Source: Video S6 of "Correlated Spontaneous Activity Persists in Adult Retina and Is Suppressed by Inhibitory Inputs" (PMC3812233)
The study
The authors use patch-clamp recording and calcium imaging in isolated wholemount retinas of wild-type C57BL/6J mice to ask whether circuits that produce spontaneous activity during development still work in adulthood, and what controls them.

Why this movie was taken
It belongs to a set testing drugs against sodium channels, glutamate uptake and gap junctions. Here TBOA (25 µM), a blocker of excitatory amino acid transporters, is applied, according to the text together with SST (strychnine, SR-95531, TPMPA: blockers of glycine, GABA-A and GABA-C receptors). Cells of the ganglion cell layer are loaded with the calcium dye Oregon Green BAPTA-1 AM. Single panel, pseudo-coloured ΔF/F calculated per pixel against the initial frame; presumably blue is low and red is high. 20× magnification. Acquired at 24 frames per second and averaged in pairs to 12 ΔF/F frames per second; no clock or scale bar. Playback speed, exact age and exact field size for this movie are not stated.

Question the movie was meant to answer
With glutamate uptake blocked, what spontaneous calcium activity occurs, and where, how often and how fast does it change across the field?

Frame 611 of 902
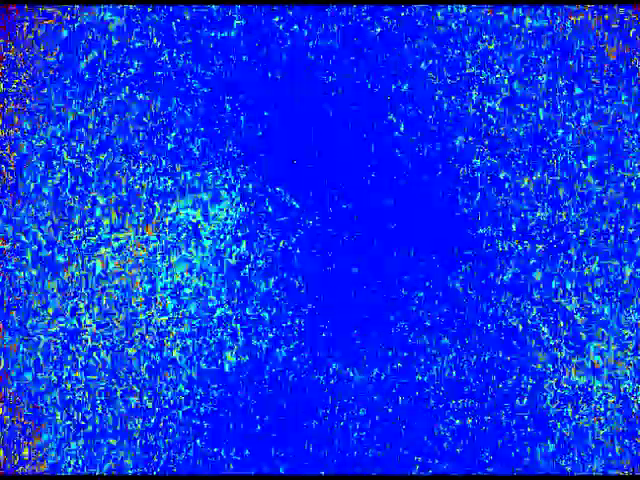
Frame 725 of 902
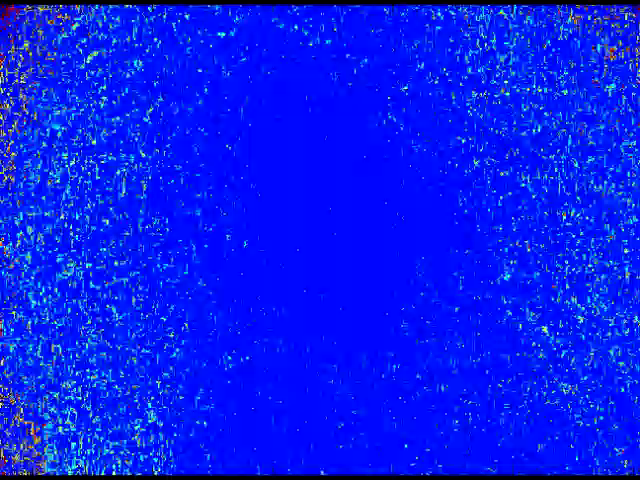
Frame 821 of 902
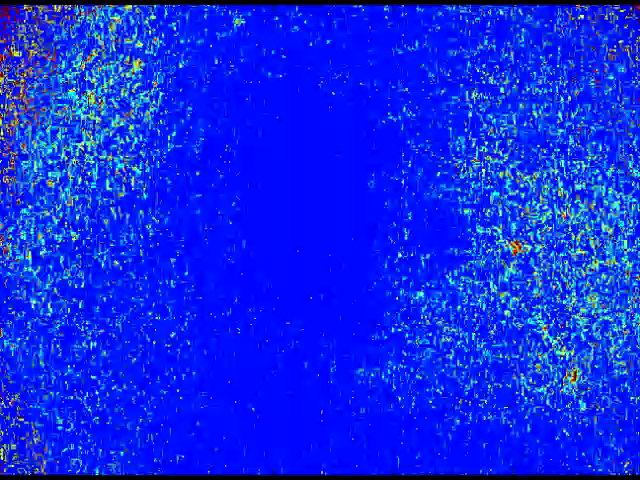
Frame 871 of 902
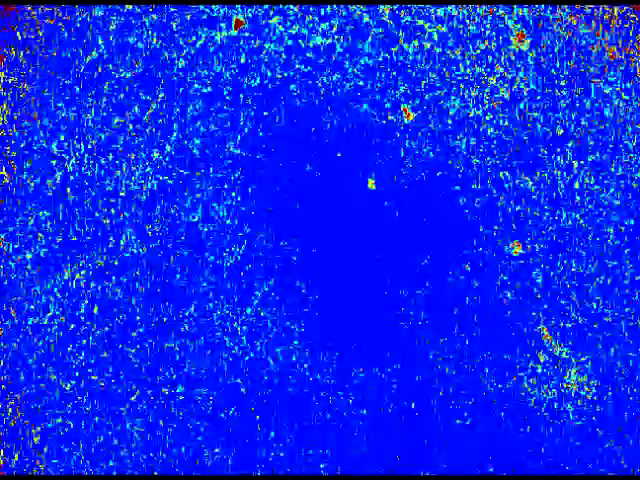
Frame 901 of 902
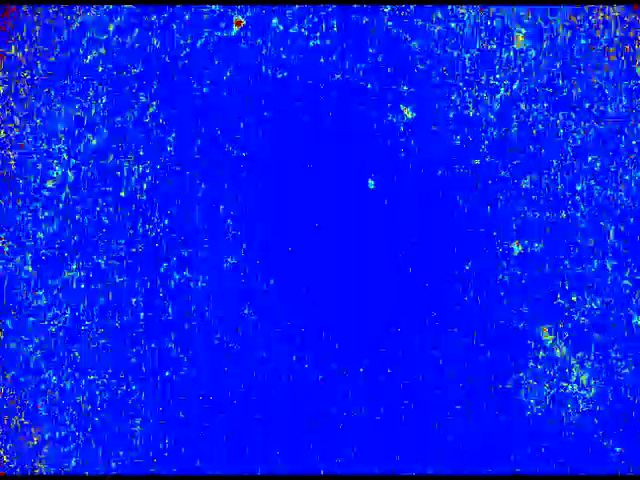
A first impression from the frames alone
A compact patch stays lit, or lights again, behind the sixth wave. After the sixth wave has climbed away, the tissue here first thins to a soma and a streak (849). A small patch around them then stands out (871-875) and still does at 901, when nearly everything else has faded. It does not spread for about 1 s or more (30 movie frames taken as 1 s). The notes discuss the streak and soma but not the patch. A local rise inside a fresh refractory wake is unexpected if all the local bipolar terminals are depleted. Possible readings are one cell's arbor bursting on its own, a local glutamate hot spot under uptake block, or a next wave that has not yet spread. Contrast against recovering surroundings may exaggerate it.

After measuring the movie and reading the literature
One small retinal patch outlasts a passing wave
Once, after one of four slow calcium waves crossed this spot in an adult mouse retina with inhibition and glutamate uptake blocked, a patch roughly 0.1 mm wide around one cell body and a thin process stayed bright for about two seconds, to the end of the movie, while the tissue around it returned to rest.

This is one event: 1 of 4 wave passages at one site, in one TBOA movie, cut off by the last frame. What cell it is and why it persists could not be tested, because there is no raw fluorescence, filled cell, glutamate signal or later footage.

What is seen is solid. In adult mouse retina with inhibition and glutamate uptake blocked, the sixth slow calcium wave rises from the lower right edge and leaves. By frames 885-901 the surrounding ring is at its pre-wave level, but a compact patch is not: 0.053 before, 0.131 at the wave, 0.084 after, flat. Its upper streak dips to 0.175 and returns to 0.283, its wave-time level, while the soma decays. So the patch stays lit and the streak lights again; the reader left both options open. The patch does not grow.

Display contrast does not explain it: pixels matched for pre-wave value and similar peaks end 1.7-1.9 times brighter inside. The block texture keeps updating. Of 4778 site-peaks in this movie, 48 keep over 0.4 of their peak after 70 frames; 34 are this patch. The other 14 are small groups; at least one was read as the next wave arrived. In the TTX movie none of 5337 does.

Several results limit the reading. The site showed no such patch after three earlier waves, and none of 10 passages at five other bright cells shows one. The streak's second rise ties in size with a spot elsewhere. Centroids at soma and streak change late, so local movement or focus change is not excluded. Sites reached late by wave 6 could not be followed.

I favour sustained calcium in one neuron's arbor and process, at about 45%: the patch is arbor-sized and joins a line-like process. That its soma fades argues for separate compartments, or against one cell. Trapped glutamate, glia, a failed next event and movement share the rest. Uptake block does recruit Müller glia to waves in young retina, the nearest result I opened; what remains new is a lone patch persisting behind a wave in adult tissue.

The reader's surprise assumes that the wake is depleted. The paper infers declining terminal glutamate but shows no local silence, and nothing here measures release. Fig. 4, the only TBOA figure by caption, does not show this patch; its current trace has small events between large ones, which may or may not be related. Older TBOA papers were not readable, so "not found in print" means not found by me.

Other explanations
1. Local glutamate hot spot under uptake block (about 18%). For: TBOA, diffuse fill, no growth. Against: line-like streak re-brightens; absent in 3 of 4 passages. Untested: no glutamate imaging.
2. Müller or astrocyte calcium trailing the wave (about 15%). For: TBOA recruits Müller cells to waves in P11 retina, and their compartments act separately. Against: patch wider than a typical Müller cell's lateral spread (established knowledge). Untested: bulk OGB-1 does not identify cells.
3. Next wave held up or a failed local event (about 10%). For: sEPSC trace under TBOA shows small events between large ones. Against: the body never falls to baseline first, does not grow, and it is only about 75-100 frames after the last peak, where this site's intervals were 184-246 frames (from the peaks).
4. Motion, focus, drifting material or display (about 12%). Against: matched pixels, texture updating like nearby tissue (0.587 vs 0.592), gradual build-up, a reference soma (516,246) within about 1.1 px late. For: the centroid changes at the soma and streak noted above. Not closed without raw frames. Fixed puncta predate the wave and may come from the single-frame baseline.

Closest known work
Nearest opened: PMC4566075 (passages). Same: waves with 25 µM DL-TBOA and calcium imaging; uptake block raises Müller participation at P11 from 13% to 61%. Differs: developing retina, labelled glia, inhibition not the target; no lone patch outlasting a wave in the passages read. Left as new: one arbor-sized patch in adult retina that persists behind a wave, cause unknown.
PMC8806189 (opened, passages): compartmentalised Müller transients, developing, finer scale; notes 25 µM TBOA may act mainly on neuronal transporters.
PMC4861735 (opened, passages): review; uptake limits glutamate spread, TBOA synchronises ON and OFF cells.
PMC3812233 (opened): source.
PMC10352111 and PMC10901804 (listings only): modelled spillover plateaus in striatal dendrites; separable dendritic calcium in starburst cells. Leads, not tests.
Blankenship 2009, Firl 2013, Akrouh 2013: cited in these papers, not found by search, not read, so prior description there is not excluded.

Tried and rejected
Contrast against recovering surroundings: rejected. Frozen video blocks: rejected. Patch as origin of wave 6: rejected. Growth into a new wave by 901: not seen. Always-slow site: rejected for the patch; the upper streak was also slow after wave 1 (0.45 left at +75 frames) but not waves 3 or 5. General halo around bright somata: rejected, 0 of 10 passages at other cells. First persistence scan of S5 and main: start-up baseline fault, repeated with a different baseline. Simple fall with the surroundings, the reader's refuting case: not what is seen.

